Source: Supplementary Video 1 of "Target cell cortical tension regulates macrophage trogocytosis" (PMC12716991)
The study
The authors ask what makes macrophages either nibble small membrane pieces from an antibody-coated target (trogocytosis) or engulf it whole (phagocytosis). They use cultured target cells and giant unilamellar vesicles (GUVs), which are membrane-only cell mimics, with microscopy, flow cytometry and micropipette aspiration.

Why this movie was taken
It tests a change in membrane tension during live contact. Green: macrophages (CellTracker Green in the cytosol, LifeAct-GFP on actin); the line is not named for this movie, probably mouse RAW 264.7. Magenta: the GUV channel. The GUV is coated with AlexaFluor647 anti-biotin antibody; GUVs in the study also carry a rhodamine lipid. A micropipette holds the GUV; a white arrow appears when suction is applied. Single-panel confocal movie. Printed top left: time, 0 to 1122 s over 34 frames (about 34 s apart if even). Printed top right: GUV tension, 0.27 mN/m in the first frame and 3.68 mN/m in the last. No scale given.

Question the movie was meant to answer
How does a macrophage interact with an antibody-coated vesicle before and after the vesicle's membrane tension is changed, and does its behaviour differ?

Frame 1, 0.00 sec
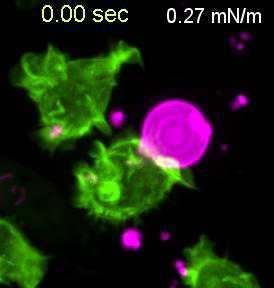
Macrophages recognise antibody-coated targets through Fc receptors. From other work, clustering of these receptors triggers Src-family and Syk kinase signalling, then Arp2/3-driven actin growth that pushes membrane over the target. The cell can close that membrane around the whole target, or pinch off pieces of it. The GUV is a stripped-down target: antibody on a lipid membrane, with no cytoskeleton or response of its own. Its tension is therefore a mechanical variable the pipette can set. A slack bilayer costs little force to draw into buds or tubes, whereas a taut one resists, so raising tension could plausibly discourage nibbling and leave engulfment as the easier route; that is the idea under test.

At 0.27 mN/m, one macrophage has already engaged the GUV but has not enclosed it. LifeAct and GUV signals overlap in a bright patch at the contact, consistent with actin gathering where receptors meet antibody, and a thin actin-rich protrusion extends beside it. The rest of the GUV is still round and free, with a small bulge on the far side that is probably membrane held in the pipette. GUV-channel spots within this macrophage and its upper neighbour may be earlier bites, but could equally be small free vesicles taken up or stuck on the surface.

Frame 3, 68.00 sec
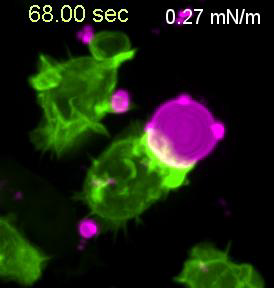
The macrophage is converting its first foothold into a broad adhesive cup. By 68 s the zone where LifeAct overlaps the GUV has spread from a small patch to a wide crescent covering about a quarter of the vesicle's face, and dense, lumpy actin builds up behind it, with a bright knob at one edge. The likely process is zippering: each newly bound antibody recruits Fc receptors at the contact margin, and local actin growth carries the membrane to the next ones. The cell also loses the round ruffles on its far side and elongates toward the GUV, suggesting that actin is being redirected to the contact. The printed tension is unchanged, so a tension change is not needed to start a cup. However, most of this happens in one step (34-68 s) in which every cell in the field changes unusually much and the GUV dims by about a fifth, so a refocus or unrecorded pause may exaggerate the speed.

The GUV keeps its size and round outline, and no bite is seen leaving; a cup this size could still lead to either outcome. The earlier reading of the bulge as pipette-held membrane now looks doubtful: similar spots shift around the GUV, so they are more likely small attached vesicles or buds. The upper macrophage is now contacting a small vesicle, where LifeAct overlaps it.

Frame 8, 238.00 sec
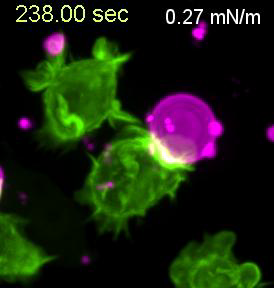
The macrophage carries its cup a little further around the slack GUV, then begins to lose ground. LifeAct overlap grows from about a quarter of the vesicle's face at 68 s to about a third by 136-170 s, and slips back to just over a quarter by 238 s, so zippering has given way to a stalled, reorganising contact. The dense actin knob at the cup's edge disperses by about 136 s. LifeAct is now strongest at the cup's base, with a fainter, sharply bounded sheet over the GUV, probably a thin membrane lip with sparser actin. Actin turnover could be shifting force from advancing the rim to pulling at the base, as nibbling would require, but traction is not visible here.

The GUV keeps its size. A small GUV-channel knob stays on the cup's upper edge from about 102 s, probably an attached vesicle or a bud held by actin. No piece can be followed leaving: a spot within the macrophage near the contact at 204 s is gone in the next frame, as a drifting vesicle would be. The upper macrophage loses its small vesicle without engulfing it and extends an actin-rich protrusion to the cup margin. New spikes at the engaged cell's rear weaken my suggestion that its actin was being redirected to the contact.

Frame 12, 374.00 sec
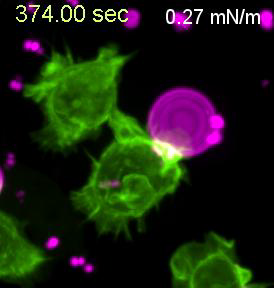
The macrophage is losing ground as an engulfer while it starts to deform the slack GUV at its base. Its cup narrows instead of closing: the thin lip shrinks gradually, and by 374 s the LifeAct overlap is down to about a fifth of the vesicle's face, as a compact patch on a short, actin-rich stalk. Within that patch the GUV membrane no longer follows a smooth arc. A lobe bulges into the dense actin by 272 s, and by 340-374 s two bright lobes are separated by a nick. Probably rim actin disassembles faster than new Fc receptor contacts form, while actin at the base pulls slack bilayer into buds, the first step of nibbling; small vesicles wedged in the contact are the alternative. The rest of the GUV stays round and about the same size, and neither lobe has detached.

A ring-shaped ruffle forms over the cell body from about 340 s, probably a dorsal ruffle or macropinocytic cup, so actin remodelling is not confined to the target. The elongated GUV-channel signal inside this cell's outline stays put while free vesicles drift past, favouring internalised or firmly bound membrane. The upper macrophage loses another small vesicle by 340 s, and its protrusion widens into a sheet reaching the engaged cell beside the contact.

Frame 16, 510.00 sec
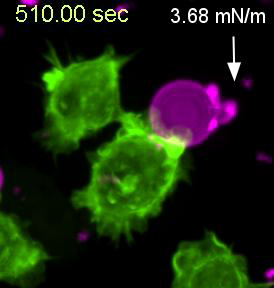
The macrophage draws small buds from the slack GUV until suction raises the tension about 14-fold, between 476 and 510 s. From 408 s the lobes in its actin stalk lengthen and separate, and by 442-476 s they are distinct GUV-channel puncta extending about 10-15% of the vesicle's diameter into the stalk, with darker gaps behind them. This looks like trogocytosis in progress: actin probably pulls spare bilayer into buds. None is seen moving deeper into the cell, so scission is unproven, and wedged vesicles remain possible.

Once the GUV is taut, its broad lobes are gone from the stalk and two puncta remain just inside the contact. Aspiration should use up spare membrane and make buds costlier to hold, so lobes may have been pulled flat while cut or trapped pieces stayed. A faint projection now leaves the far side, probably membrane drawn into the pipette. LifeAct forms a small rounded lip and a new band along the flank, hinting at renewed engagement by either macrophage. All cells change about twice as much as usual across this step and the GUV dims, so a refocus or pause may contribute to these differences.

The engaged cell's ring ruffle shrinks steadily, then collapses into a compact actin patch, consistent with a closing macropinocytic cup.

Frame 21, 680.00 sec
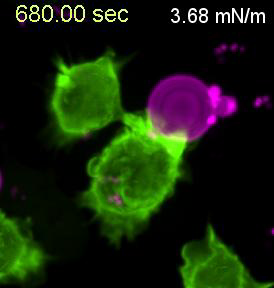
The macrophage stays firmly attached to the taut GUV but has barely begun to engulf it: after 170 s at high tension LifeAct strongly overlaps no more of the vesicle than just after suction. The rounded lip that LifeAct marked lasts until about 578 s, then flattens into a compact patch on the bright actin wedge, while the flank band persists faintly. My suggestion that engagement had resumed is therefore weakened, although a very faint LifeAct haze spreads at the flank by 646-680 s. Probably the grip at the base is maintained while the rim turns over without net growth; tension alone has not yet released the stall.

No new buds are drawn into the wedge, as expected if a taut bilayer resists pulling. The two GUV-channel puncta inside the contact stay separate to 578 s, appear as one from 612 s, and drift slightly back toward the GUV rather than into the cell. They could be nibbled pieces, tethered buds or trapped vesicles. The GUV stays round, and its projection holds a similar length, consistent with steady aspiration.

Another spot appears over the cell body at 646 s and shifts by 680 s; with no visible path from the contact, a captured free vesicle is likelier. The compact actin patch left by the ring ruffle disperses by about 578 s, as expected after macropinocytic closure.

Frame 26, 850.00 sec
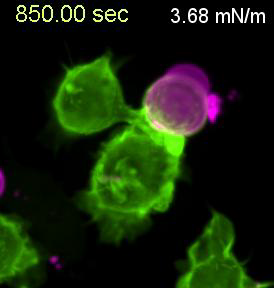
The macrophages have switched from stalled gripping to engulfing the taut GUV. LifeAct advances frame by frame from about 714 s: it overlaps roughly a quarter of the vesicle at 680 s, over half by 782 s and more than four-fifths by 850 s, when only a cap on the side away from the cells is bare. The earlier flank band was probably the start of this cup, so the stall was a delay of roughly 170-200 s after suction, not a failure. The advance starts while the pipette projection is still present.

The bare cap bulges beyond the cup's edge from 816 s, suggesting that rim actin, probably with myosin, squeezes the GUV as it closes; macrophages constrict antibody-coated gel beads in this way in other work (PMC8585483). That shape needs spare membrane, and the projection disappears between 782 and 816 s: membrane may have been pulled from the pipette, or the GUV slipped free, in which case the printed tension may no longer apply.

The GUV-channel punctum at the contact now lies flush with the vesicle, so the cup gathers it in with its target; no piece moves into the cell body. The upper macrophage tapers into an arm reaching the cup, so either or both cells may build it. The spot I thought captured at 680 s is gone by 714 s, favouring a drifting vesicle.

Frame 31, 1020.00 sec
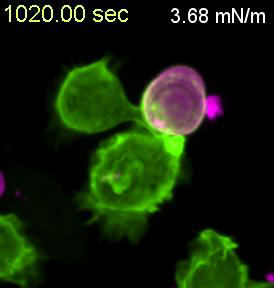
The macrophage cup is now closing over the GUV, and this last stretch is slower: after covering most of the vesicle in about 130 s, it takes the next 170 s to work over the exposed cap. LifeAct enters the cap faintly at about 884-918 s, reaches across it by 952-986 s, and by 1020 s outlines almost the whole GUV while the cap shrinks gradually. The notch at the cap's edge also softens, as expected if a constricting rim has moved forward. Whether the membrane has fused shut cannot be seen, and the GUV still sits outside both cell bodies in a thin actin-lined sleeve.

Dense actin persists at the base, probably anchoring the cup. The upper macrophage stretches into a teardrop with a tapered arm, suggesting tension through the cup and a shared target. The bright vesicle clump stays outside the sleeve, and no bite is seen leaving; a faint GUV-channel spot near the base at 918 s lasts one frame.

Meanwhile, the lower macrophage's ruffles curl around its long-held GUV-channel signal from about 884 s, suggesting surface-bound membrane in a small cup; this weakens the earlier internalised reading.

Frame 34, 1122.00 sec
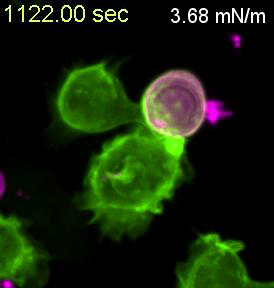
The macrophage cup finishes spreading over the GUV. LifeAct streaks cross the last bulging cap by 1054 s, then form a nearly continuous outline by 1122 s. As the cap shrinks and the notch disappears, the vesicle becomes nearly round, suggesting that the constricting rim has passed over it and the remaining actin presses more evenly. Membrane fusion cannot be resolved, so this is near-complete envelopment rather than proven phagosome closure. The GUV has not been drawn into a cell body, and dense actin still anchors its base. The bright GUV-channel patch gathered in at the contact stays beneath the actin sleeve.

The upper macrophage's arm broadens at the cup, alongside a bright LifeAct flank, strengthening the case for shared engulfment. The lower cell's ruffle shrinks around its GUV-channel signal, consistent with a small cup closing there.

Overall, the macrophage gripped the slack GUV without enclosing it and drew small buds into its actin, whereas whole engulfment followed the tension rise after a long delay, without new buds. The sequence fits tension favouring phagocytosis over trogocytosis, but no bud was followed into the cell, and contact time and the second macrophage could also contribute.

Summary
Macrophages grip antibody-coated membrane, presumably through Fc receptors, and use actin either to advance a cup around it or to pull pieces off. Here the lower macrophage starts with a small LifeAct-rich contact on the slack GUV (0.27 mN/m) and broadens it into a cup over about a third of the vesicle's face by 136-170 s. The cup then narrows to a compact grip on a short actin stalk by 374 s. GUV membrane bulges into that stalk from about 272 s and forms separate buds or puncta by 442-476 s, which looks like trogocytosis in progress.

Suction raises the tension to 3.68 mN/m between 476 and 510 s. The broad lobes disappear from the stalk, two puncta remain at the contact, and the grip persists without clear advance through 680 s. LifeAct then spreads steadily from 714 s to cover more than four-fifths of the vesicle by 850 s. The rim works more slowly over the last bulging cap, probably squeezing it, until LifeAct nearly surrounds the GUV at 1122 s. By then the upper macrophage's arm also reaches the cup. The vesicle remains outside both cell bodies, so envelopment is nearly complete but membrane closure is unproven.

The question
The behaviour differs: on the slack GUV the macrophage's cup stalled and membrane was drawn out in small buds (238, 374 and 476 s), whereas after tension rose no new buds formed and the cells nearly enveloped the vesicle (850 and 1122 s). The movie answers the question partly. The order of events fits low tension favouring nibbling and high tension favouring phagocytosis, as reported for GUVs filled to different tensions (PMC12869388). But the cup advanced only about 200 s after suction, so longer contact or the second macrophage's help could also explain it. Completed trogocytosis is not shown: no bud is followed into the cell, the puncta could be wedged vesicles, and a possible refocus or pause at the tension step clouds the loss of the lobes. With one GUV, no constant-tension control and possible loss of pipette hold by 816 s, cause is not established. In another movie of the study a larger GUV at 3.63 mN/m was still not enclosed at 918 s, so tension alone may not ensure completion.

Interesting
1. Envelopment is delayed, then steady. Little advances for about 170-200 s after suction, then the rim covers most of the GUV in about 130 s. The grip may have to cross a threshold of receptor signalling or actin reorganisation first. The timing is clear; the threshold is a guess. Test it by imaging Syk activity and actin across tension steps applied at different contact times, with constant-tension controls.

2. Buds appear in the actin stalk while the GUV is slack, and the broad lobes vanish at the tension step. Taut membrane may be pulled flat before pieces are cut. The lobes are clear; retraction and scission are uncertain. Test it with fast 3D imaging through repeated tension steps and a dye that reports separation from the GUV.

3. Two macrophages appear to share one target, and the bare cap bulges beyond the cup at 816-850 s before rounding up. Both cells may build the sleeve, and a constricting rim may change the tension set by the pipette. The contact and deformation are clear; who pulls is not. Test it with differently labelled macrophages, a membrane-tension probe, and acute myosin-II or Arp2/3 inhibition.

